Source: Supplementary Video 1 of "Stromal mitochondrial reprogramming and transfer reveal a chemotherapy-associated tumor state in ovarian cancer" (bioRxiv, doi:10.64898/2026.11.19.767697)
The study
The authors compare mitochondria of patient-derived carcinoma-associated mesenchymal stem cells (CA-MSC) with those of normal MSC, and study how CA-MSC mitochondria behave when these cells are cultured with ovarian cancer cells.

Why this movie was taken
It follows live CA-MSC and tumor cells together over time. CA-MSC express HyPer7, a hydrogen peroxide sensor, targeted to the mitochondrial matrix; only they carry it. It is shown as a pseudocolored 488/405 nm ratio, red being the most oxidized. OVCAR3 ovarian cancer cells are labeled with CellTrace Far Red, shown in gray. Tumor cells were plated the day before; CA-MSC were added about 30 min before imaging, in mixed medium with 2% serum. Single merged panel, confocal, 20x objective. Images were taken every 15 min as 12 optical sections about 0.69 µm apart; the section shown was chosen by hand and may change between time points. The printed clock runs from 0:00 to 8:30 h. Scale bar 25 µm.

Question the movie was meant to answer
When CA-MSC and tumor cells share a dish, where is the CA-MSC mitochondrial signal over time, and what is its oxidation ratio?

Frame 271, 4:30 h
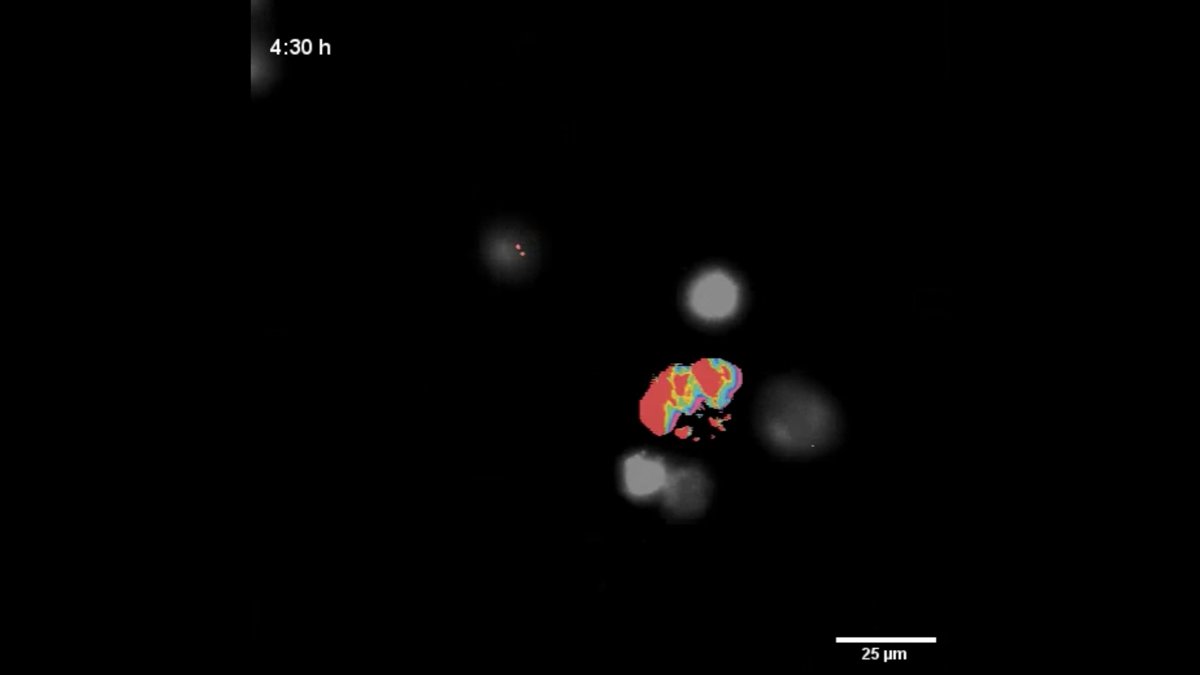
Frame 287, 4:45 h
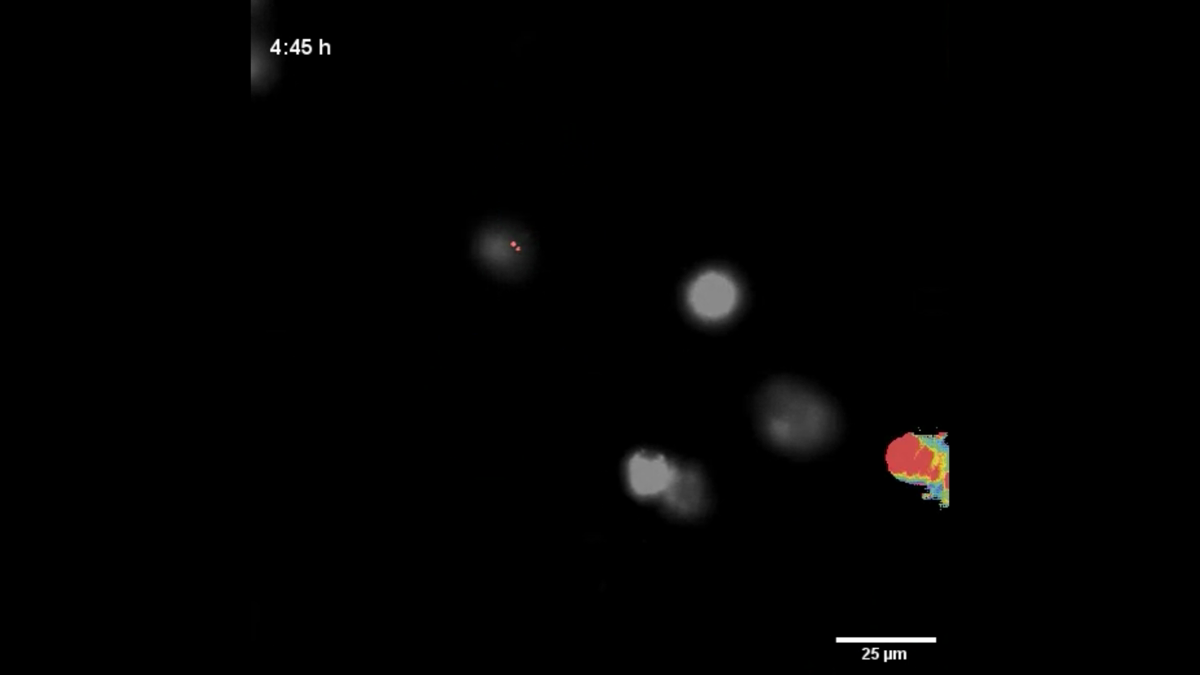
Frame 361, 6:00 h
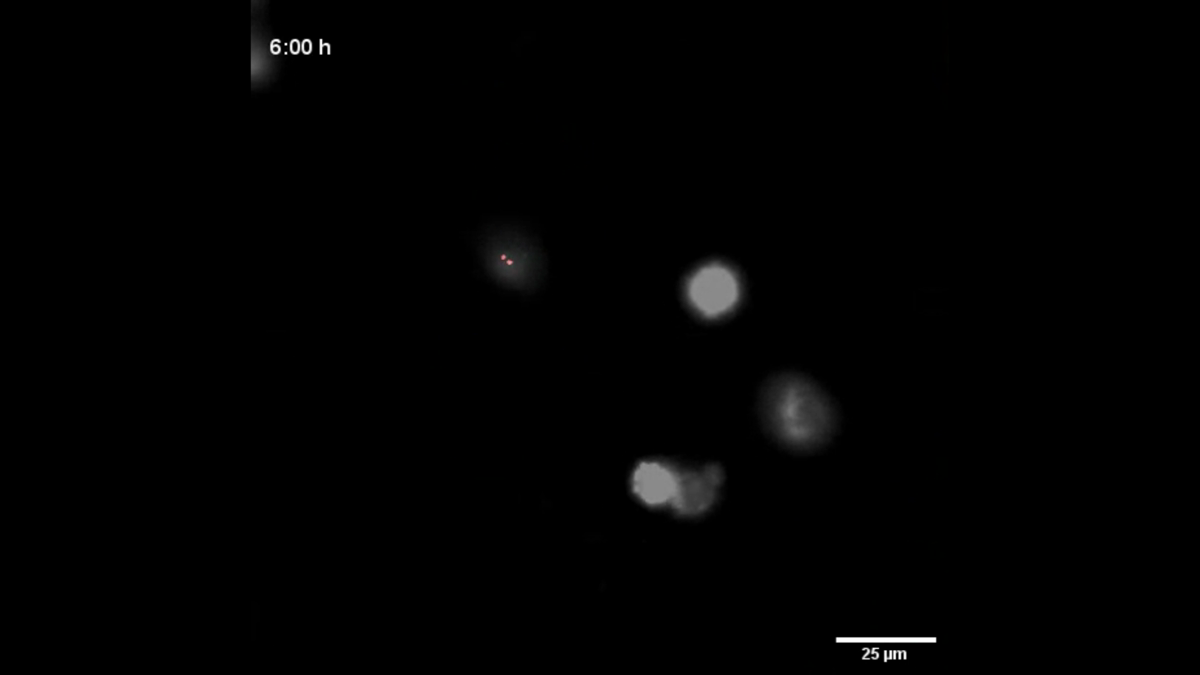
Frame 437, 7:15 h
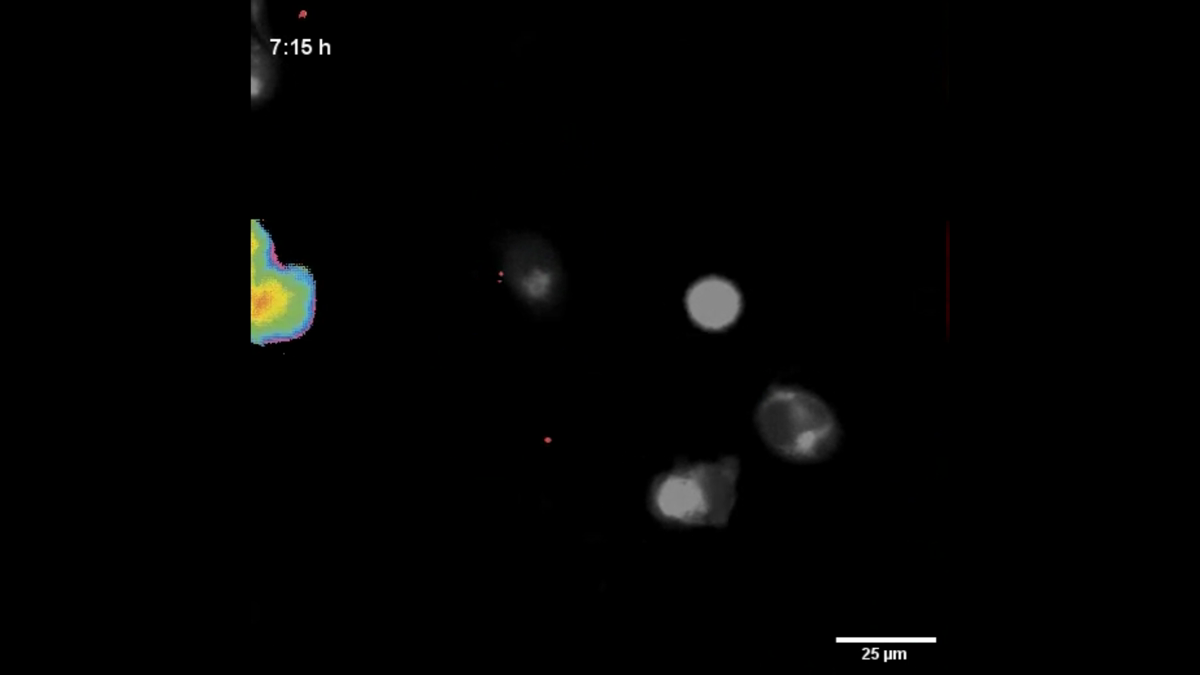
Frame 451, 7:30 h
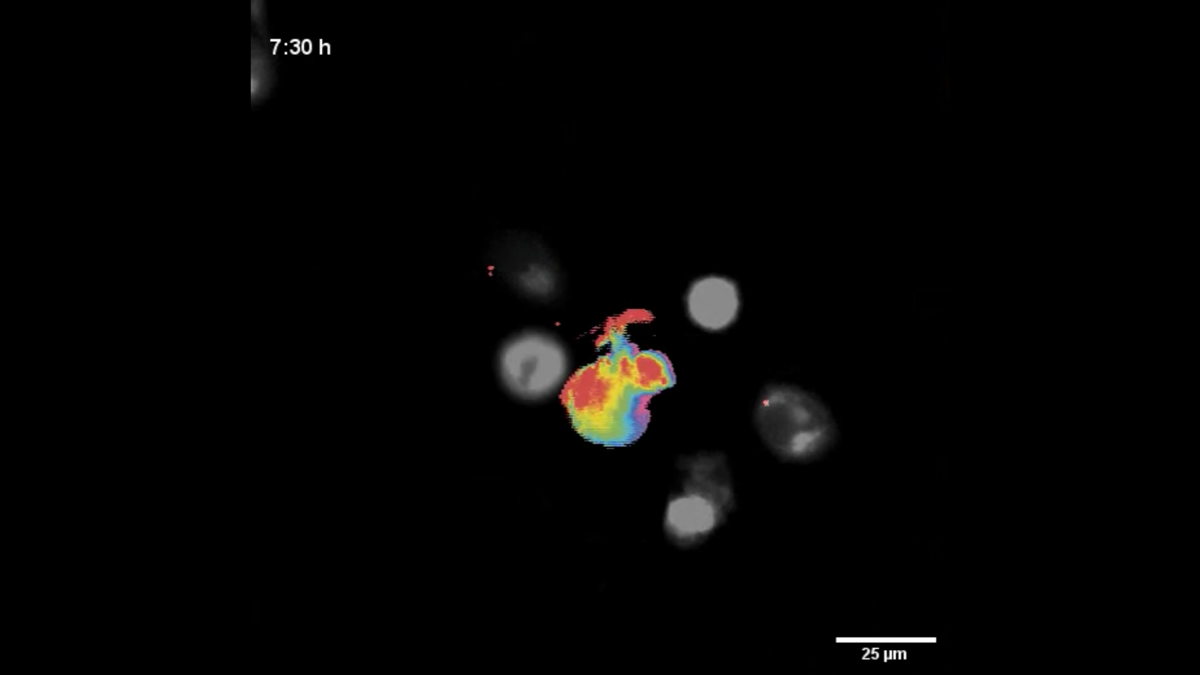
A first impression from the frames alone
The HyPer7 speck pair behaves as a linked doublet that turns as it reaches the cell edge. Seen: two oxidized specks stay roughly 1-2 µm apart from 4:30 to 8:00 while crossing the cell. Their axis is oblique to nearly along the direction of travel through 6:15, then swings until it lies along the cell border at 7:00-8:00. Only one speck is clear by 8:15. The notes record the pairing and crossing but not this reorientation. Inference: independent debris or independently carried vesicles should change spacing, so the two may be one dumbbell-shaped mitochondrial fragment, two fragments in one vesicle, or two particles tied to one patch of membrane. Alignment with the border suits membrane attachment or a thin peripheral compartment. Rolling of a cell with attached specks also predicts a changed axis, through foreshortening near the limb. Uptake is not shown.

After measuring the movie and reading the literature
Paired oxidized specks move and turn together
In one tumor cell (one pair, one movie), two tiny oxidized specks of apparent stromal origin stay 1 to 2.3 micrometers apart for 3.5 hours as they shift from over the middle of the cell to its dim edge and the line joining them turns; whether they are physically joined, inside the cell, or simply carried on a rolling or flattening cell was not settled.

This concerns one pair of specks in one tumor cell in one movie. No second movie exists, and the tests that would prove a link or uptake (raw stacks, membrane markers, quenching) cannot be run here.

The tumor cell lies beside the first stromal cell. When that cell is gone from view at 4:30 h, two red HyPer7 specks are seen over the tumor cell. The paper uses them as its example of transferred mitochondria (Fig. 6C).

The pair is real. Fits resolve it in 15 of 15 time points, spacing 1.05-2.25 um, mean 1.81, though only 7 of 15 show two separate blobs. The axis turns from 56 to about 25 degrees, holds to 6:15, then swings to about 94 degrees by 7:00. It ends only loosely parallel to the edge, 7-43 degrees off. Separation changes far less per step than the pair moves: its variance is 1-4% of that expected for independent specks, though shared motion of the cell inflates this contrast.

Does this mean one linked body? Not by itself. A third speck across the same cell also holds its distance, near 21 um. From 5:00 to 6:45 the separation shrinks along the direction of travel while the other component stays near 0.9 um, as for a patch carried over a rolling cell. But that test is weak: circular-shift p is 0.07-0.25, 6:30 is mispredicted, and the doubling of the perpendicular component at 7:00 is not explained. A CTFR spot does not keep a rigid relation to the pair. At 7:00 the tumor dye also sharpens, and the authors chose sections by hand; sharpness correlates with axis angle overall (0.74) but not before 7:00.

My best account, at about 50%, is two particles or one two-bead body held to one near-surface patch of a cell that rolls or flattens. Section choice (about 20%) and a dumbbell or shared vesicle turning by itself (about 20%) remain open.

For the source paper: the video legend places the signal within the cell at 8 h. At 7:00-8:00 the pair is near the dim edge: outside the faintest contour in 3 of 5 time points and inside it in 2. Fig. 6C's legend says 8 h, its panel 6 h. This does not exclude uptake; the movie does not show it.

Long-lived, separate, oxidized transferred mitochondria are known (PMC10042539), as are beaded ones (PMC8942278). What is left is the turn of a single doublet: a modest lead.

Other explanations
1. Apparent turn mainly from hand-picked sections and changing focus (about 20%). For: Methods say sections were manually selected to follow the signal; texture index rises from 0.059 to 0.098 at 6:45-7:00 and the neighboring oval cell sharpens from 0.037 (6:15) to 0.069 (7:15), when dy jumps; sharpness vs axis rho 0.74. Against: the swing begins at 6:30, before the main sharpening; inside the early (to 6:45) block sharpness does not track the axis (rho 0.18) or dy (-0.24).
2. One dumbbell or beaded mitochondrion, or two fragments in one vesicle, turning by itself inside the cell (about 20%). For: an in-plane turn is needed after 6:45; components merge in 8 of 15 time points. Against: separate in 7 of 15; merging is expected for 2-pixel blobs under 2 um apart; in 3 of 5 late time points the midpoint is outside even the faintest contour used.
3. Two particles versus one body on the patch: cannot be divided in this projection.
4. Independent debris moving by chance (about 3%): checks, with the shared-motion caveat.
5. Bleed-through or autofluorescence in CTFR: in Fig. 6C the faint CTFR spot is about 4 um from the specks (visual estimate); not supported.
6. Replacement of particles between 15-min time points: not excludable.

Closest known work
Nearest opened: PMC10042539 (passages read; eLife 2023): macrophage mitochondria persist for 15 h of time-lapse in breast cancer cells as oxidized, depolarized bodies distinct from the host network, 57% without LysoTracker. Same: long-lived, separate, oxidized transferred signal. Differs: uptake is supported there by markers; no doublet spacing or axis in the passages read. Left as new: one doublet whose axis turns as it reaches the edge.
PMC8942278 (passages read; PLoS Biol 2022): pulled mitochondria become pearls on a string before separating, and transplanted mitochondria are tracked singly. Same: linked matrix beads are a real form. Differs: mechanical extraction and injection; no reorientation in the passages read.
PMC5638882 (passages read; Nat Commun 2017): gold nanorods on A549 membranes lose translational and rotational freedom as endocytosis begins. Same: rotation of a rod-like cargo informs on attachment. Differs: nanoparticles, subsecond 5D tracking.
PMC8999611 (not opened, search abstract): vesicles held on the surfaces of rounded cancer cells.

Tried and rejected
Rolling alone: x fits loosely, y fails after 7:00, 6:30 is mispredicted, circular-shift p 0.07-0.25. Rigid rotation of the whole cell: the CTFR spot's bearing from the pair changes without the pair axis following. Axis-border alignment as a statistic: n=1 and threshold-dependent. Constant spacing as proof of a link: a distant third speck also holds its distance. Focus as the whole cause: sharpness does not track axis or dy before 7:00, nor dy after it (rho -0.30). Second example: no other long-lived close pair found. CTFR bleed-through: none at the specks in Fig. 6C. Gray dot at 8:30: undecidable. Edge distances of a check were spoiled by holes at the specks at some times; a check filled-mask values are used.

